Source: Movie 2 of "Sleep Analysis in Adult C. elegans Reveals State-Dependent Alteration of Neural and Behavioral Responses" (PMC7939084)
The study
The authors follow spontaneous sleep and waking in young adult C. elegans hermaphrodites in microfluidic arenas, and test behaviour and calcium activity of single neurons when chemicals are delivered in either state.

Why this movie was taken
It demonstrates the automated closed-loop system on one freely moving animal expressing GCaMP (brighter when calcium rises) in the ASH sensory neurons; the listed ASH strain carries Psra-6::GCaMP3 and a Pofm-1p::GFP marker, so not every bright spot need be ASH. The arena is 3 × 3 mm with round microposts (200 µm diameter), under continuous flow, 5× objective. Grey brightfield frames (green light, one per 10 s) track movement to classify the animal as awake or asleep; dark frames are fluorescence trials (blue excitation, 10 frames per s, 30 s each) with a 10-s pulse of aversive copper chloride from 5 to 15 s (1 µM in the caption, 1 mM in the text). State changes and stimulus are labelled on the frames. Clock top left (h:min:s); playback 37.5× for brightfield, 3× for fluorescence. No scale bar visible.

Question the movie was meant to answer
How do the animal's movement and the fluorescence of ASH behave before, during and after a copper pulse given in different behavioural states?

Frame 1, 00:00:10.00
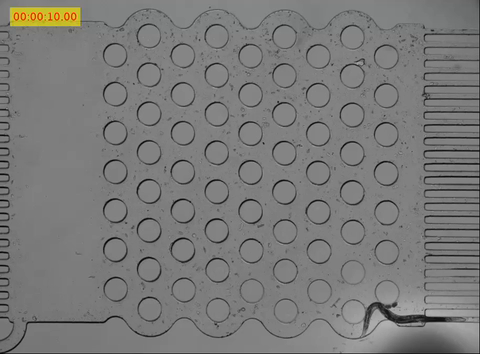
The system is one young adult worm and the circuit that turns a noxious chemical into escape. The paired ASH neurons in the head extend ciliated endings to the nose, where they meet the surrounding fluid. In earlier work, copper depolarises ASH and calcium enters; ASH then excites command interneurons that drive backward crawling through the body-wall muscles. Adult sleep, known from other studies as a reversible quiescence with reduced responsiveness, could weaken this path at the sensory neuron or downstream of it. Recording ASH calcium with GCaMP alongside movement, in each state, can help separate those possibilities.

Here the worm lies at the arena's edge, bent sharply beside a post, with one end inside a narrow side channel. That end is probably the head, because it turns pale beyond the dark, granule-filled intestine, as the pharyngeal region does, whereas the opposite end tapers finely like a tail. Small dark bodies beside the mid-body bend may be laid eggs, though debris is possible.

The bend shows muscle contracted or relaxed unequally on the two sides, but a single still cannot show whether the worm is crawling or quiescent. No state is labelled yet, and brightfield carries no calcium signal, so this frame sets only the starting posture.

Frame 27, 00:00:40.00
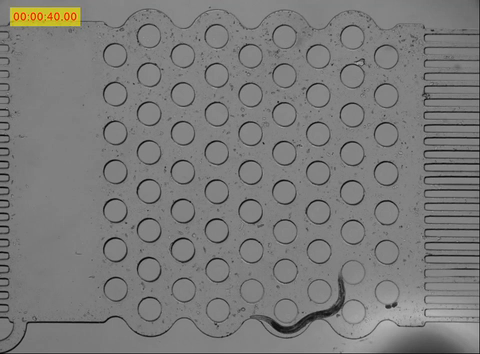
The worm is awake: in 30 s its motor circuit first backs it out of the side channel and then turns it around. By 0:20 the pale, pharynx-bearing end has left the channel and curls beside its mouth, while the finely tapered tail leads along the scalloped edge. By 0:30 the tail has moved roughly half a body length, so this stretch is backward crawling. By 0:40 the ends have swapped: the pale end with the sharp border at the dark intestine now lies farther from the channels, and the gradually tapering tail is swung up between posts. The worm has therefore reoriented by about 180°, although one image per 10 s hides the turn itself.

A reversal followed by a turn is a common escape or search sequence in other studies, with AVA and A-type motor neurons driving the backward wave. No copper pulse is labelled, so this one is probably spontaneous or touch-driven.

The two dark bodies stay put as the worm leaves; each is about a quarter of a post's width, matching an egg's size (about 50 µm), so laid eggs are now more likely.

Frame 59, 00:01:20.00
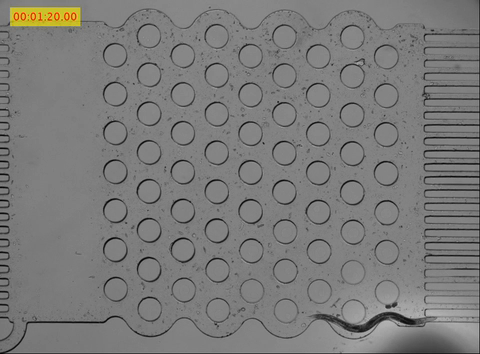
The awake worm alternates long forward runs with a sharp turn, roaming almost the whole arena in 40 s. It first moves about 2.4 mm in 10 s, about two body lengths and at least 240 µm/s, from the lower edge to the posts on the opposite side. By 1:00 its mid-body has shifted only about 0.4 mm and its rear half is folded into a tight hairpin, while the head already points back toward the lower edge, as at the end of an omega turn. It then runs back to the lower edge by 1:10 and about 2 mm along it to the side channels by 1:20, near the two still-unmoved probable eggs.

In other studies, AVB and B-type motor neurons sustain forward runs, while head and neck motor neurons such as SMD and RIV produce omega bends. With no pulse labelled, this is probably spontaneous exploration and a clear waking baseline.

The pale, pharynx-bearing end is in front after each run and the needle-like tail trails, which supports forward crawling throughout.

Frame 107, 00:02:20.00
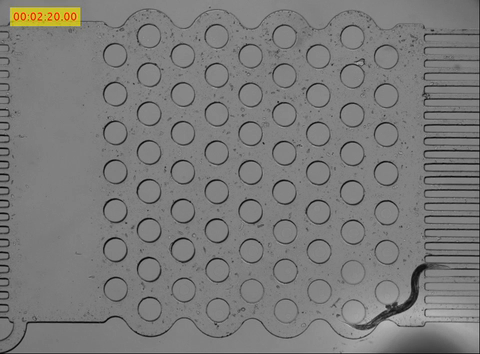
The awake worm has switched from roaming to probing locally, repeatedly advancing and backing up within about half a body length of the side channels. Its pale, pharynx-bearing end withdraws from one channel, pushes far into it by 1:50, retreats by 2:10 with the front bent sharply along the openings, and enters a higher channel by 2:20. The opposite end tapers to a fine tail, so this strengthens the head assignment for this stretch.

The alternation suggests forward drive (AVB, B-type motor neurons) giving way to brief backward drive (AVA, A-type), while head motor neurons redirect the nose. Wall contact may trigger the retreats: in other studies, nose touch acts through ASH, FLP and OLQ, but brightfield cannot show whether ASH is active here.

From 1:50 to 2:00 posture hardly changes. The worm soon moves off without a labelled stimulus, so this is probably a waking pause; two images cannot establish sleep.

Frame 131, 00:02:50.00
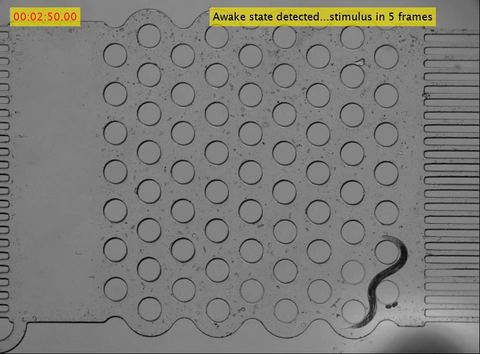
The awake worm backs out of the channel and then redirects itself into the post field, a reversal followed by reorientation. Its pale, pharynx-bearing head slips to the channel mouth by 2:30. By 2:40 the tail has been pushed roughly a quarter body length backward and hooks around a post at the lower edge, while the head sits at a lower channel. By 2:50 the tail has drawn forward again and the head curls around a post, facing away from the channels.

This order fits A-type, backward drive giving way to B-type, forward drive, with head and neck motor neurons biasing the bend. The post probably helps shape it, because the body presses along its curve.

The closed-loop system labels the worm awake from 2:40 and is counting down, with five frames (about 50 s) left at 2:50. The reversal therefore came before any labelled copper, so reversing alone cannot be taken as a sign of an ASH response to copper; calcium and timing will be needed.

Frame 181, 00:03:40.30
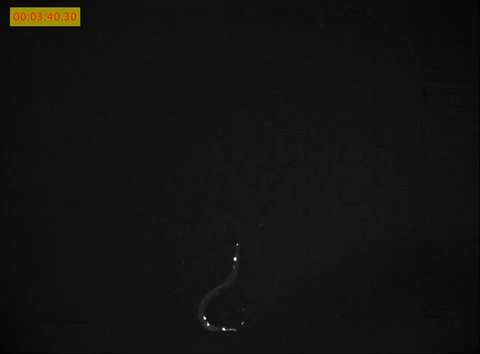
The awake worm stays in a high-locomotion state right through the countdown, so this trial begins from strong waking drive. Its motor circuit carries it from the side channels across the post field to the opposite side, shifting mid-body by roughly 0.5–1.5 mm every 10 s. By 3:40.00 the rear half is folded sharply behind a head that points away, as at the end of a turn.

The first fluorescence frame is a baseline, since copper is due only at 5 s. The body has shifted more than 1 mm from 3:40.00, too far to crawl in 0.3 s, so the clock probably omits a delay while the system switches modes.

Each body end carries a bright spot roughly 110–125 µm from its tip. At one end a thin streak joins that spot to the tip, as ASH dendrites would join their cell bodies to the nose, and paired spots, probably anterior coelomocytes carrying *ofm-1* GFP, lie about 250 µm from the same tip. That end is therefore probably the head. *sra-6* promoters are also known to drive expression in PVQ tail neurons, which could explain the opposite spot. One frame cannot show whether ASH calcium is raised.

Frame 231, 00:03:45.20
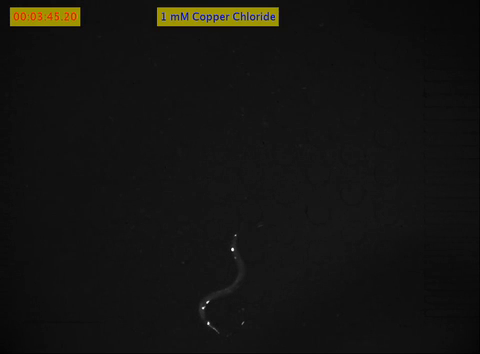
The awake worm spends the pre-copper baseline in short back-and-forth bouts, so brief reversals in this trial precede the stimulus. Twice, at about 3:41.1 and 3:43.3, the body pushes head-first until the nose and its ASH dendrites hook sharply, and each time it then slides back. The second withdrawal carries the tail about 250 µm between 3:43.3 and 3:44.8. This suggests forward (B-type) drive alternating with backward (A-type) drive, perhaps because the nose meets an obstacle or the arena edge; in other studies nose touch can itself trigger reversals, partly through ASH.

The streaked end continues to look like the head, because the dendrites run from its tip to the ASH cell bodies and the probable coelomocyte pair follows behind. The spot near the opposite tip still fits PVQ, though that identity is not proven.

The copper label has just appeared, while the worm is starting to advance again. ASH shows no sustained rise beyond fluctuations as the head bends. Only about 0.2 s have passed, and copper may not yet have reached the nose, so this does not indicate unresponsiveness.

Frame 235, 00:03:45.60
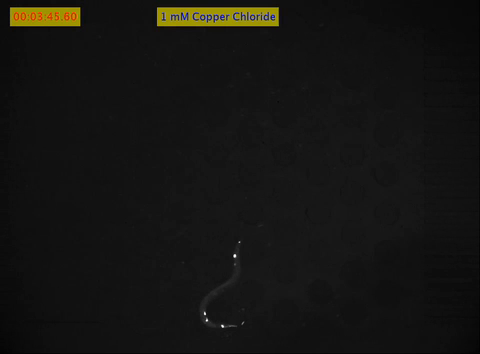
The fluid around the awake worm is being exchanged while it makes another head-first push. By 3:45.40 a faintly glowing front, probably fluorescein from the switching control stream, outlines the posts and has just reached the body. By 3:45.60 the glow has moved beyond it, so copper has probably reached the nose, although the dye shows fluid exchange rather than copper itself; in this laboratory's protocol the dye is in the control fluid, not the copper (PMC9293671).

The body advances by roughly 60–110 µm in 0.4 s, with the ASH cell bodies, dendrites and coelomocytes swinging around the front bend and the probable PVQ spot following, as expected under B-type forward drive. This repeats the spontaneous pushes seen at about 2-s intervals before copper, so it is probably a continuation of that rhythm and no escape is visible yet.

ASH shows no convincing rise: its cell bodies stay at their pre-copper level. GCaMP3 is slow and a signal takes time to build, so a response cannot yet be excluded.

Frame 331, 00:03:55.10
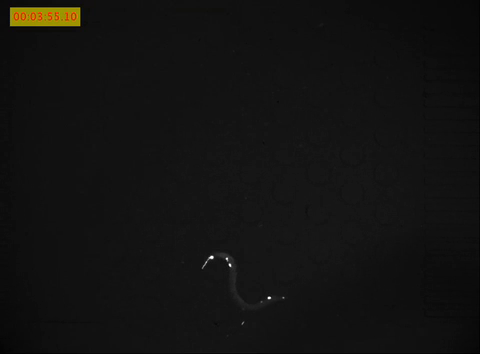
The awake worm answers copper with both sensory activation and a long escape. The advance stops at about 3:45.8 and backward crawling begins by 3:46.0. The ASH cell bodies brighten from about 3:46.2, 1 s after the label, and reach a plateau near 1.75 times baseline by 3:47.2–3:47.6, with the dendrites also about doubling. The coelomocytes and probable PVQ spot hardly change, so this fits calcium rising in ASH, although partial saturation may hide the true peak.

The reversal covers about 0.9 mm, three-quarters of a body length, in the first 2 s. After a pause it continues to about 3:53.3, more than two body lengths in all, with the body coiled into a ring near 3:51–3:52. ASH probably excites AVA and A-type motor neurons. The movement starts no later than the visible ASH rise, so indicator delay or an ongoing spontaneous bout could explain its first step.

From about 3:53.5 the worm moves head-first again by roughly 0.4 mm, while the copper label is still on and ASH is still bright. Forward drive therefore recovers before ASH calcium visibly decays.

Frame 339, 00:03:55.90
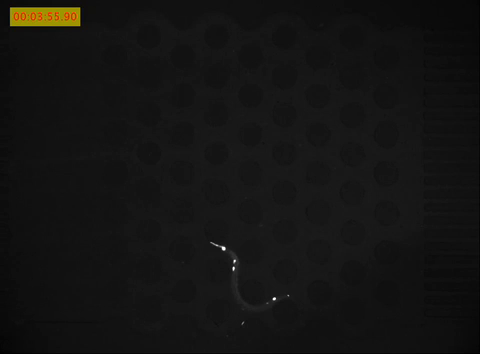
The awake worm's recovery of forward drive is short-lived: it starts backing up again just as copper is being washed away. The head-first advance continues by roughly 50 µm to 3:55.50 and stalls to 3:55.70. By 3:55.90 the presumed PVQ spot near the tail has slipped back about 100 µm along the rear bend, while the nose has withdrawn and swung to the other side. Probably A-type drive has briefly overtaken B-type drive again, with head motor neurons redirecting the nose.

A dye band enters with the incoming fluid, reaches the head by about 3:55.40 and is already fading upstream. It probably marks the stream switch at each end of the pulse, so the nose should now be leaving copper.

The ASH cell bodies and dendrites stay bright, without a resolvable fall. Lingering calcium, slow GCaMP3 decay or saturation could each explain this. The new reversal could reflect persistent ASH output, a removal response or flow change, or a spontaneous bout like those in the baseline.

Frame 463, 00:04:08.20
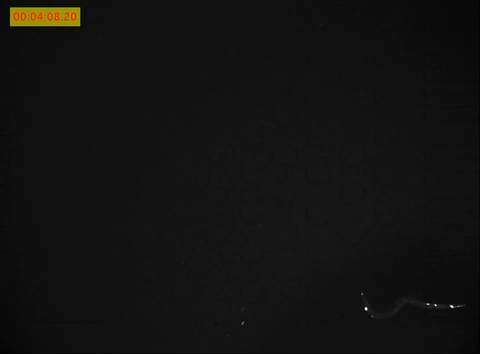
The awake worm makes a second reversal after copper, turns sharply and runs away in a new direction, so forward drive now wins. The backward crawl continues for about 0.6 mm until about 3:57, and the body curls almost into a ring with nose close to tail, resembling the omega turn that follows ASH-driven reversals in other studies. The head opens out of the ring near 3:58.9 and by 4:00.10 points roughly opposite its heading at 3:55.90. The worm then runs head-first about 0.9 mm in 2 s, consistent with B-type drive, and enters a side channel. It barely moves until about 4:04.4, then creeps roughly 200 µm deeper; this brief slowing is probably due to confinement and is not evidence of sleep.

ASH stays at its copper plateau to 4:00, about 5 s after the label ended. It looks fainter in the channel, but the coelomocytes, which do not report calcium, dim there by about a quarter too. Relative to them, the ASH cell bodies stay near their peak until about 4:03 and then decline to roughly 1.5 times that of the neighbouring cells, against about 1.05 before copper and 1.75 at the peak. Calcium is therefore probably falling slowly, and the abrupt dimming is mainly weaker light.

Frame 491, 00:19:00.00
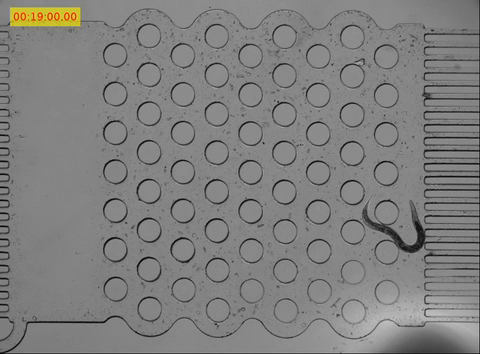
The awake worm ends the trial almost at rest with its head in the side channel: it creeps about 40 µm deeper by about 4:09, then holds nearly the same posture to 4:10.00. The strong escape drive has therefore subsided, though confinement may also be limiting its waves. Relative to the neighbouring coelomocytes, the ASH cell bodies have lost about half of their rise but remain above the pre-copper level, so ASH calcium is probably still recovering about 15 s after the pulse.

The record then jumps almost 15 min, and whatever the worm did in between, including any sleep, is unseen. The laboratory's published protocol imposes a 15-min wait after each trial before another can be triggered (PMC9293671), which lets ASH and the circuit recover.

By 18:50 the worm is back among the posts beside the channels. Over the next 10 s the pale, blunt head, at the end nearer the channels, unhooks and swings roughly 400 µm, while the deep bend shifts about 200 µm and the needle-like tail stays nearly in place. Motor neurons are thus still driving muscle, so the worm is not in sustained quiescence. No state is labelled.

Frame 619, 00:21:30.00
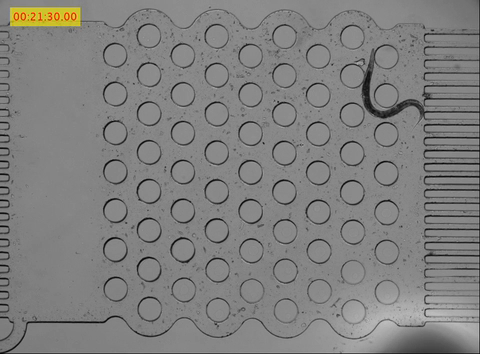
The worm's locomotor drive falls off over this interval until it is nearly still. The blunt, pale, pharynx-bearing head leads and the needle-like tail follows as the worm advances along the channels and into the posts, reaching the scalloped edge by 20:20. Its mid-body moves at about 10–25 µm/s at first and peaks near 45 µm/s between 19:40 and 20:00, still far below the earlier waking runs of over 200 µm/s. By 20:40 it has slid tail-first by about 300 µm, probably a brief A-type backward bout after the nose met the wall.

By 21:10 it has settled around a post with the tail hooked, and 20 s later the bends and tail have shifted only about 40 µm. Forward and backward drive both seem to be weakening, as expected near sleep onset. In other studies the RIS neuron promotes such quiescence, but it is not observed here. Two similar postures and no state label cannot distinguish sleep from a waking pause.

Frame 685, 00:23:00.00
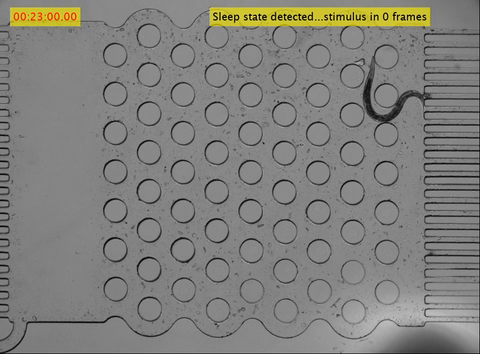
The worm has entered a quiescent state that the closed-loop system classifies as sleep from 22:00. A last small adjustment comes first: by 21:50 the head has drawn back about 50 µm and the rear bend has tightened by a similar amount, a weak tail-first slip that could be active or passive settling. From 22:00 to 23:00 the front of the body and the main bend hold within about 15 µm, while the rear arch creeps only about 50 µm over the whole minute, under 1 µm/s. The waking countdown brought shifts of hundreds of micrometres every 10 s. This strengthens the sleep-onset reading at 21:30.

Drive from both A- and B-type motor neurons is probably suppressed, perhaps by RIS-like sleep neurons. The body stays curved around the post, which may help hold it passively, and the slow creep may be relaxation or drift in the flow.

The classification rests on movement alone, so reduced responsiveness and reversibility remain untested. The countdown is now at zero. The pale, pharynx-bearing head lies among the posts while the needle-like tail rests at the channels, so the nose is exposed to the flow. ASH calcium is not yet visible.

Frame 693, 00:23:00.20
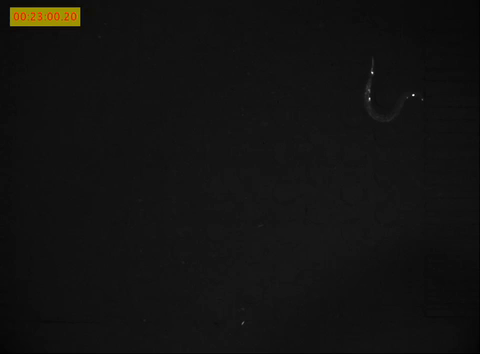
The sleeping worm stays quiescent through the switch to fluorescence imaging. Its curve around the post and both ends match the last brightfield posture, whereas in the waking trial the body moved over 1 mm across the same switch. Motor drive therefore remains low. Blue light can rouse worms through LITE-1 in other studies, but it has triggered no visible movement yet, though 0.2 s is too short to exclude a delayed response.

The labelling supports the head assignment at 23:00. A thin streak runs from the tip among the posts to a bright spot about 120 µm behind it, fitting ASH dendrites and cell bodies, with probable anterior coelomocytes further back. The spot about 100 µm from the tip at the channels fits PVQ.

Copper is due about 5 s into the trial and no dye front has appeared, so this is the sleep-state ASH baseline. The visible streak is probably resting GCaMP fluorescence; one frame cannot show whether sleep changes resting calcium or the copper response.

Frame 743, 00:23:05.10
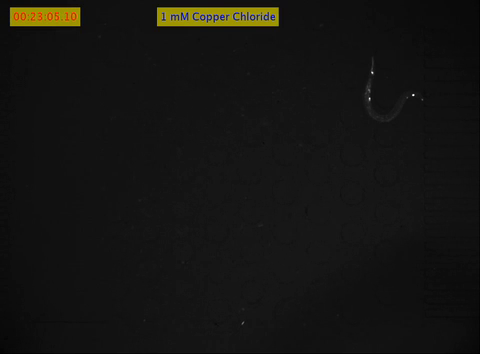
The sleeping worm remains quiescent through the whole pre-copper baseline. Both ends and the curve around the post hold their positions for about 5 s, whereas in the waking baseline the body slid back and forth by roughly 100–250 µm about every 2 s. Forward and backward motor drive therefore both stay low, and five seconds of blue light has not visibly roused the worm. That makes a LITE-1-driven awakening less likely, though subtle head or pharyngeal movements would not be resolved.

The presumed ASH cell bodies and dendrites show no clear change beyond flicker, so resting calcium looks steady. Comparing its level with waking is unsafe, because position and illumination differ.

The copper label has only just appeared, and no dye front is visible around the worm. In the waking trial the front took about 0.2–0.4 s to arrive, so copper has probably not reached the nose yet. This stillness is therefore baseline, not a failure to respond, and any later movement will start from a quiet background.

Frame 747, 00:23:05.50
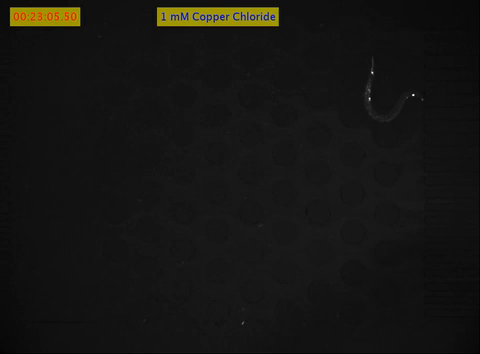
The sleeping worm is now meeting the incoming copper stream and has not moved. At 23:05.30 the dye front is still threading between the upstream posts, well short of the worm. By 23:05.50 its glow has spread roughly 1.5–2 mm further, to the posts beside the side channels. Copper is therefore probably at or close to the nose, although the glow around the head is too faint to time its arrival.

The nose, the curve around the post and the tail all hold their places, so A- and B-type motor drive stays low and the stream switch has not visibly roused the worm. At the same stage of the waking trial, the body was already advancing head-first, in one of its spontaneous bouts.

The ASH cell bodies and dendrites show no rise beyond flicker. In waking, the rise became visible only about 1 s after label onset, so this silence cannot yet be attributed to sleep; the next second or two is the real test.

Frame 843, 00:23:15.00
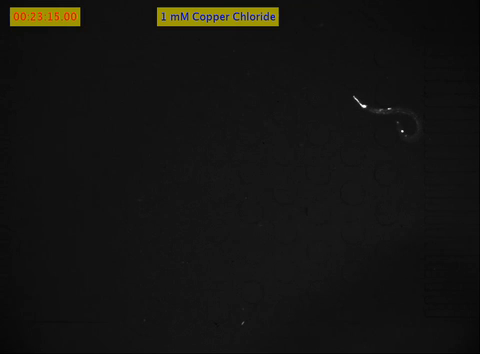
The sleeping worm's ASH neurons respond to copper strongly, but the escape is slow and weak. ASH brightens from about 23:06.3–23:06.5, 1.2–1.4 s after the label and only slightly later than in waking. It rises in a quick step by 23:06.7 and then more slowly to about 2.7 times baseline by 23:10, while the coelomocytes stay flat, so this is probably calcium. The peak matches the waking plateau despite dimmer surroundings.

Movement starts with that rise: in about 0.4 s the tail unhooks and swings roughly 250 µm while the nose hardly retreats. The head then withdraws only about 0.3 mm by 23:15.00, averaging about 40 µm/s. In waking, the worm backed about 0.9 mm in 2 s and over two body lengths in all. At the end the nose swings some 45°, probably through head and neck motor neurons.

This favours sleep weakening the path downstream of ASH, perhaps at AVA or A-type motor neurons. In a published set of trials with this system, average ASH responses to copper did not differ between sleep and waking (PMC9293671). Still, ASH climbs more slowly here, saturation limits amplitude comparison, posts and wall may impede backing, and this is one trial per state.

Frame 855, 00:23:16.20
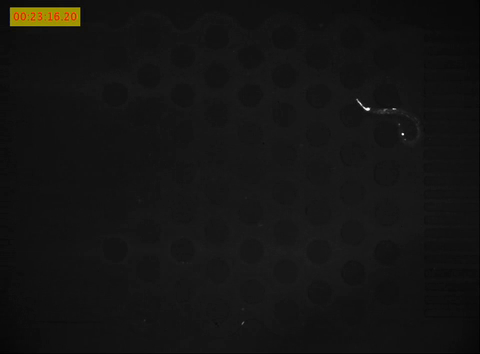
The sleeping worm keeps up its slow retreat as copper is washed away, and the switch back to clean buffer provokes no new burst of movement. The nose and ASH cell bodies draw back only about 35 µm in 1.2 s, roughly 30 µm/s as during the pulse, with part of that in the last 0.2 s. The probable PVQ spot does not lead tail-first but shifts about 25 µm into the rear bend, so the body is partly bunching around the hooked tail. A-type drive is therefore probably weak, and the post may block backing.

The dye band enters by 23:15.20, has spread around the worm by about 23:15.60 and is fading upstream by 23:16.20. At this stage the awake worm slipped back about 100 µm and swung its nose across.

The ASH cell bodies and dendrites remain bright without a clear fall, as they did in waking. Lingering calcium, slow GCaMP3 decay or saturation could each explain this. The mismatch between bright ASH and feeble movement still fits damping downstream.

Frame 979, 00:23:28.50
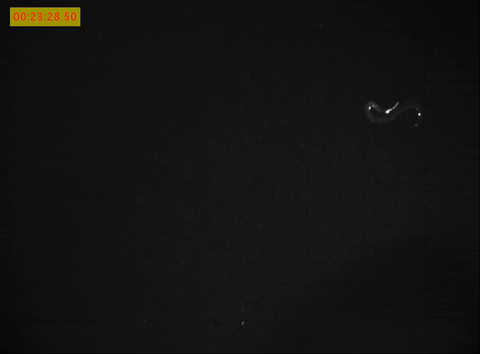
The sleeping worm completes a delayed escape turn, but the turn does not lead to a sustained run. Between 23:16.20 and 23:18.40 the head folds back until the nose points roughly opposite its former heading, an omega-like bend probably driven by head and neck motor neurons. By 23:20.40 the ASH cell bodies have advanced about 100 µm and the probable PVQ spot follows around the rear bend, so B-type forward drive has briefly returned.

Progress then nearly stops. The nose swings across by 23:24.30 and back by 23:26.30 while the body bends barely shift, so the head circuit is active without strong locomotor drive. The waking turn led to about 0.9 mm in 2 s. The turn itself was not feeble, so damping may fall mainly on reversal and run drive, although posts and the worm's own body may obstruct it.

The ASH dendrites stay bright well after copper, but look modestly dimmer by 23:28.50 while the PVQ spot does not. Calcium is probably falling slowly; head angle could contribute. Renewed sleep cannot be judged yet.

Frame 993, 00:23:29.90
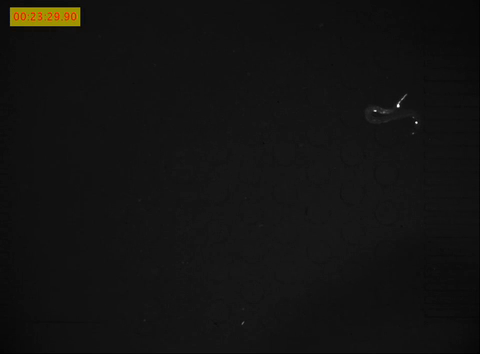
The worm that was asleep before copper is still moving about 15 s after the pulse, but in a brief body shift rather than a run. Little changes until 23:29.10; then within about 0.4 s the head pushes nose-first, carrying the ASH cell bodies roughly 60 µm (about 90 µm over the whole interval), before the movement slows. The coelomocyte region near the bend follows headward, while the tail with its probable PVQ spot shifts about 70 µm away from the head. The rear bend flattens instead of passing backward as a clean wave. Head and anterior motor neurons therefore probably drive a short forward push, with the opposite tail shift reflecting straightening or a push against the wall or posts.

The ASH cell bodies stay bright, but their dendrites look thinner and slightly dimmer while PVQ stays bright. This fits slow calcium decline, although focus and head angle could contribute. The trial closes with the worm at least partly roused, so renewed sleep is not shown.

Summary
ASH neurons sense copper at the nose, and their calcium rise is known to recruit command interneurons that drive backward crawling. The awake worm backed out of a channel, turned, roamed and probed side channels (0:10–3:40), and made short back-and-forth bouts before copper. After the copper label (3:45.2), backward crawling began by 3:46.0 and ASH brightened from about 3:46.2 to a plateau by about 3:47.6. The worm backed about 0.9 mm in 2 s and more than two body lengths in all, reversed again after copper, curled as in an omega turn (3:57–3:59) and ran into a channel (by 4:02). Relative to coelomocytes, ASH then declined only slowly.

After a gap of almost 15 min, locomotion waned (19:00–21:30), and the system classified the still worm as asleep from 22:00. It held still through a 5-s fluorescence baseline. Copper (label 23:05.1) brightened ASH from about 23:06.4 to about 2.7 times baseline by 23:10, but the head withdrew only about 0.3 mm by 23:15. A head turn and brief forward push followed, leaving the worm at least partly roused. Motor-neuron roles are inferred from other work.

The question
The movie answers this partly. Before copper, the awake worm moved in short bouts (3:40.3–3:45.2) and the sleeping worm was still (23:00.2–23:05.1), with no sustained ASH change in either. During copper, ASH brightened in both states, about 1 s after the label in waking and 1.2–1.4 s in sleep, and reached a similar brightness, though more slowly in sleep. The awake worm reversed fast and far (3:46.0–3:53.3), whereas the sleeping worm retreated slowly and little (23:06.5–23:15.0). Afterward, ASH stayed bright for seconds in both; the awake worm reversed again, turned and ran, while the previously sleeping worm turned but barely travelled. This favours sleep damping the path downstream of ASH, in line with published trials showing equal average ASH copper responses in both states (PMC9293671). One trial per state, fixed order, saturation, uneven light and obstruction by posts prevent comparing true amplitudes or proving the site.

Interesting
1. Forward movement returned from about 3:53.5, with copper still on and ASH still bright, and a second reversal of about 0.6 mm followed copper's removal. Downstream circuits may therefore adapt before ASH calcium decays. Confidence is moderate, because GCaMP3 is slow and saturates. Test: image ASH and AVA together with a faster, unsaturated indicator.

2. After copper in sleep, the head turned sharply (by 23:18.4) and kept swinging (about 23:23–23:26) with little travel. Sleep may weaken reversal and run drive more than head steering. Confidence is low to moderate, since posts may block the body. Test: repeat in post-free arenas while imaging AVA, AVB and SMD, and activate AVA optogenetically in sleep.

3. In sleep the tail swung about 250 µm within 0.4 s (23:06.3–23:06.7), just as ASH began to brighten, while the nose hardly retreated. Backward drive may begin promptly at the rear without spreading to the head, so the damping may lie in sustaining or propagating the wave rather than in starting it. Confidence is low, because the hooked tail may simply have been released. Test: track body curvature at full frame rate over many trials, with flow-only controls, and image A-type motor neurons.

